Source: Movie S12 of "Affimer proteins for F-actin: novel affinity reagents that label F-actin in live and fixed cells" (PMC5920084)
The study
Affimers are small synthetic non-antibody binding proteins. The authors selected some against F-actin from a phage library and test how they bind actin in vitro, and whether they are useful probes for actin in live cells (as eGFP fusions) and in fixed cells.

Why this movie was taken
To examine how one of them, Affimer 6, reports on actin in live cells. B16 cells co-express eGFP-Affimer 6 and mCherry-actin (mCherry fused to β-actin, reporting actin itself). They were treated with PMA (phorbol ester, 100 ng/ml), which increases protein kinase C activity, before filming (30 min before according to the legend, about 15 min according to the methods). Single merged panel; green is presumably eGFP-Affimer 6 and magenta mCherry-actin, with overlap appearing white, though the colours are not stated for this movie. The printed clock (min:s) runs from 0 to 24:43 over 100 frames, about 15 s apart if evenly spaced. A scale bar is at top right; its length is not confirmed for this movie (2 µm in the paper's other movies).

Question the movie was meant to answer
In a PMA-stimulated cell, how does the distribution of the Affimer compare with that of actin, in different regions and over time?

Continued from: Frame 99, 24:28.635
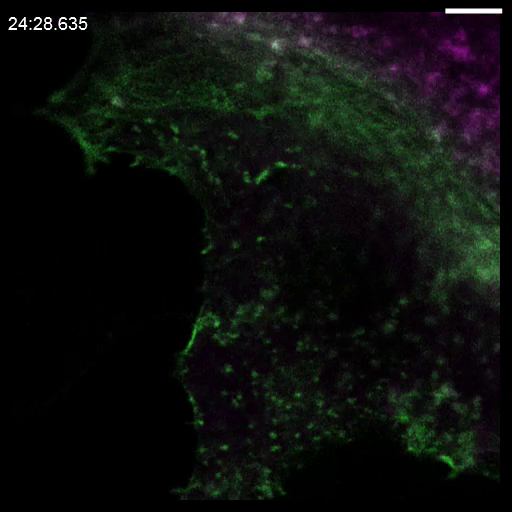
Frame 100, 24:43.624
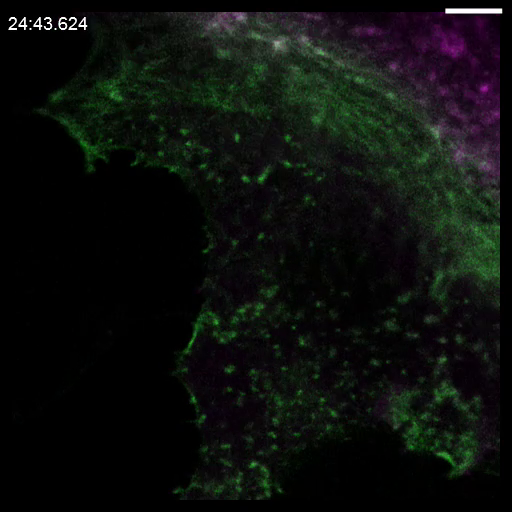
The cell continues to compact its front network into arcs, with no reversal of the earlier conversion. Along the forward border, fine strands parallel to the front become more distinct and beaded in 15 seconds, carrying Affimer 6 with some actin, while two mixed foci on that line hold their places. This fits lamellar filaments bundling under tension, though a slight focus change could also sharpen them. The ruffles beyond rearrange their clumps and still carry almost no Affimer, so the boundary between the two networks lasts to the end.

In the cell body, an Affimer-rich zigzag strand breaks into separate puncta, and nearby puncta change positions while many toward the flank stay put. Fragmentation or movement out of focus could explain this; the puncta are therefore probably a mixed population, not all static probe aggregates.

Overall, Affimer 6 reports a subset of actin, plausibly slower-turning or bundled filaments, but the movie cannot separate turnover from architecture.

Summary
This PMA-treated B16 cell keeps two neighbouring actin networks and repeatedly shifts the boundary between them. Its front ruffles and sheets probably grow by branched assembly. They collapse and regrow within tens of seconds (to 04:29) and give rise to sustained sheets by 13:29. Behind them lie actin foci, then a mesh of arcs and bundles, probably contractile, that continues into the cable-like concave edge.

The foci clear and regrow in cycles. Mesh replaces the rear foci by 07:29, the middle of the front becomes an inward arc by 09:14, and protrusion beyond it resumes in bursts before sustained sheets spread there by 13:29. Central foci clear again by 15:14, return from 15:43, and are mostly lost by 22:58. By 24:43 the Affimer-rich network has moved forward into much of the space that actin-rich front and foci had occupied.

Both markers also brighten and dim together about every 4 min 45 s, with bundles and foci sharpest in or near the dim phases. The focal plane probably drifts up and down, so some structures only seem to appear or vanish. The exchanges at 02:00–03:29, 14:29–15:14 and 20:13–20:43 do not depend on this alone, because Affimer rises there while actin falls.

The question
The movie answers this partly. Assuming the usual channel assignment, Affimer 6 and actin clearly separate by region. Ruffles, sheets and most foci are rich in actin and poor in Affimer (in fresh sheets, displayed Affimer is only 2–4% of actin), while the mesh, bundles and concave edge are Affimer-rich, and a mixed zone lies between them (00:00, 03:59, 09:29, 17:43, 24:43). The separation lasts throughout, although its boundary moves and some foci become mixed. Affimer 6 therefore under-reports the most dynamic actin. Affimer relative to actin also rises by about a third in the cell body, perhaps through mCherry bleaching, which slightly exaggerates the late shift.

The reason stays open: fast filament turnover, branched architecture, or other proteins occupying the site would all fit. Slow binding is less attractive, since Affimer 6 recovers halfway in about 6 s in the study's bleaching movie, much like mCherry-actin in its own. That is one cell each, and freely diffusing probe contributes. Affimer 6 binds F-actin at about 0.3 µM with a strong preference for filaments (PMC9450889), so free monomer does not explain its pattern. One cell, without an untreated control or single channels, cannot show PMA's effect or rule out display scaling.

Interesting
1. Some foci change from actin-rich to mixed almost in place (20:13–20:28). One ring-like focus loses about 40% of its actin as Affimer rises by about 40% in 15 s (21:58–22:13), and its actin returns from 23:13. Probe may load filaments as turnover slows, or mesh may invade. I am confident of the change and unsure of its cause. FRAP of both markers in the same focus, or jasplakinolide and Arp2/3 inhibition during imaging, would help separate the two.

2. The middle of the front switches from ruffling to a smooth arc with parallel fibres, where Affimer nearly triples between 08:29 and 08:59 at steady actin; protrusion resumes beyond it, briefly at first (09:44, 10:59). This could be local alternation of Rac and RhoA–myosin activity. I am confident of the switch and unsure of the signalling. Activity biosensors, labelled myosin II and laser cutting of the arc would test it.

3. The concave edge is a thick, continuous Affimer-rich cable early on but broken and scalloped by 24:43. Compared at successive bright phases, its Affimer signal falls to about 60% between 04:44 and 09:44 and to about a quarter by the end, while cell-body puncta change little. Its lower part also moves inward by about four-fifths of the scale bar, mostly in the last five minutes, as an empty area indents the cell's lower border. The cell may be losing edge tension and withdrawing its rear. I am fairly confident of the weakening and retraction, not of the cause. Z-stacks with membrane, paxillin and myosin II markers would test it.

